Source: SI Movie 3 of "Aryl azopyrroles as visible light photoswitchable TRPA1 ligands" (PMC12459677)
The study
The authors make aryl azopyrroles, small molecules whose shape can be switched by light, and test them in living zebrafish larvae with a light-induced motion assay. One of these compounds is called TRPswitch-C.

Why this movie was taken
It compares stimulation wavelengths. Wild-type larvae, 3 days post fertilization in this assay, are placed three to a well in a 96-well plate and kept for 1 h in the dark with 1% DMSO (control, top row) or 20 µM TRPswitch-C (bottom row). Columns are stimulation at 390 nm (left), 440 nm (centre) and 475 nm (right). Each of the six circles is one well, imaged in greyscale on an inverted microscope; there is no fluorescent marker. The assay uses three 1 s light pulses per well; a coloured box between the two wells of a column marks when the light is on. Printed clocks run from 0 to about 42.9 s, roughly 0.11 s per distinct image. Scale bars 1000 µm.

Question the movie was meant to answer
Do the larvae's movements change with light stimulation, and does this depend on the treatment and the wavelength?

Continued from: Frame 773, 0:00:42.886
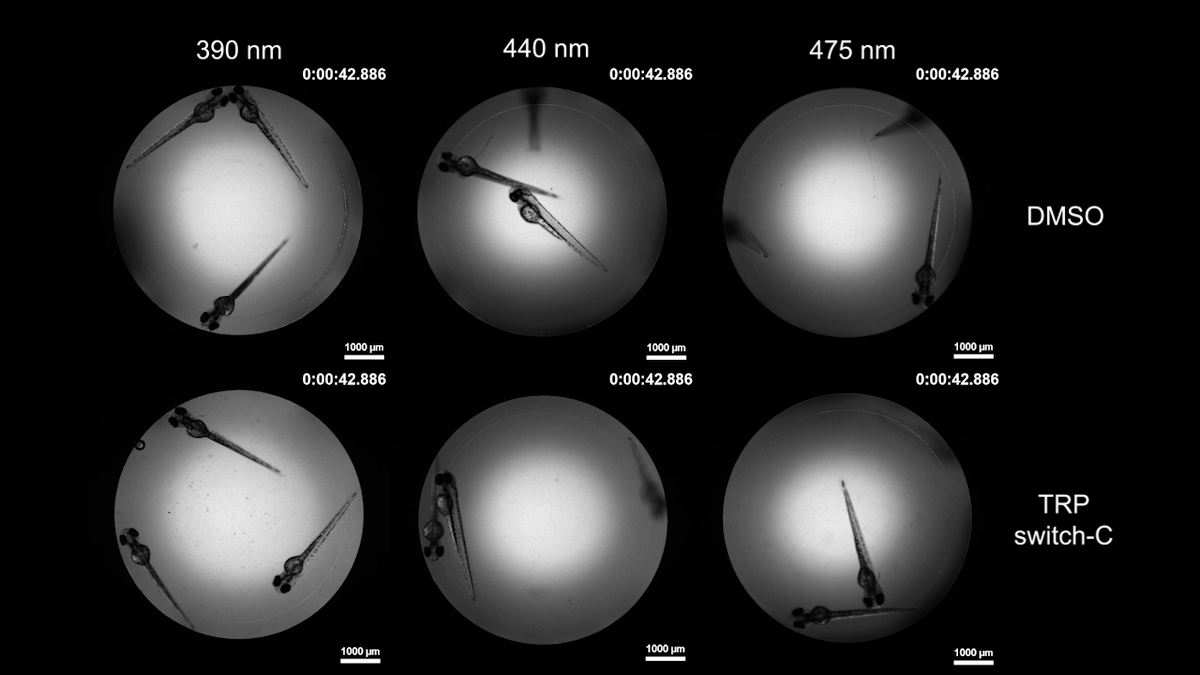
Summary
The escape circuit of 3-day larvae runs from sensory endings in the skin, through hindbrain and spinal interneurons, to motor neurons that bend the trunk. TRPswitch-C probably makes its sensory input light-sensitive through Trpa1b, a target this movie does not test. For the first 10 s, larvae in both rows rested, apart from repeated small tail swings in one treated 475 nm well. Pulses came at about 10.0, 21.0 and 32.0 s. No larva moved visibly in the first 0.1 s; the first treated swimmers, at 390 nm, started after roughly 0.5–1.0 s. Others started in the dark. The first movement beyond baseline came by about 10.65, 11.45 and 11.8 s at 390, 440 and 475 nm after the first pulse, by 21.9–22.0 s in all three wells at the second, and by 32.9, 33.1 and 33.6 s at the third. Treated larvae changed place at bursts up to about 30 mm/s, then settled within several seconds. They lay quiet by 20.9, 27.4 and about 39 s, so the circuit stopped and became excitable again. DMSO larvae mostly kept their places throughout.

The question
The movie answers the treatment part clearly and the wavelength part only partly. Treated larvae moved after every pulse at all three wavelengths. They have changed place between the frames at 10.859, 21.018, 32.027 and 42.886 s, whereas the 390 nm DMSO larvae keep the same places throughout. Control bouts came only about 3.5 s after the first pulse (475 nm) and more than 8 s after the third (440 nm). Two 390 nm DMSO larvae each flicked the tail once by about 0.1 mm, near 10.2 and 21.3 s, so violet light may irritate larvae weakly by itself, but it did not make them swim. All three wavelengths work with the compound. The 390 nm well led or tied each time, but 440 and 475 nm swapped order. Three larvae per well, possible jostling and unstated light doses prevent ranking. In a companion movie of this study, trpa1b mutants given TRPswitch-C stay still through three violet pulses while wild-type larvae swim, which supports Trpa1b as the required channel.

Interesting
First, swimming starts or continues in the dark. The active isomer may persist and hold channels open, or the circuit may sustain itself. In the study's heart movie, violet light reduces beating motion with TRPswitch-C by almost half; this remains during 5 s of dark and recovers in green light, while the DMSO heart hardly changes. That favours a persistent, light-reversible isomer. Giving green light just after the pulse in this swim assay, with calcium imaging of sensory and spinal neurons, would separate the two.

Second, 475 nm larvae started about 1.8 s after onset of the first pulse, 1 s or less after the second and about 1.6 s after the third. Leftover isomer could prime the neurons, but the slower third response and the unshortened 390 nm delay weaken this. Confidence is low. Single larvae per well, tested with varied pulse intervals and light doses, would also remove jostling.

Third, large movements at 390 nm lasted about 5 s after the first pulse and about 3 s after the second and third, and after the third they ended before those in the other wells. Desensitization of Trpa1b or circuit fatigue could explain it. With optovin, another photoactivated Trpa1b ligand, the current does not inactivate rapidly in light [PMC5605526], so desensitization cannot be assumed. This is tentative. Channel currents recorded at matched photon doses, plus more larvae tracked at high speed, would test it.

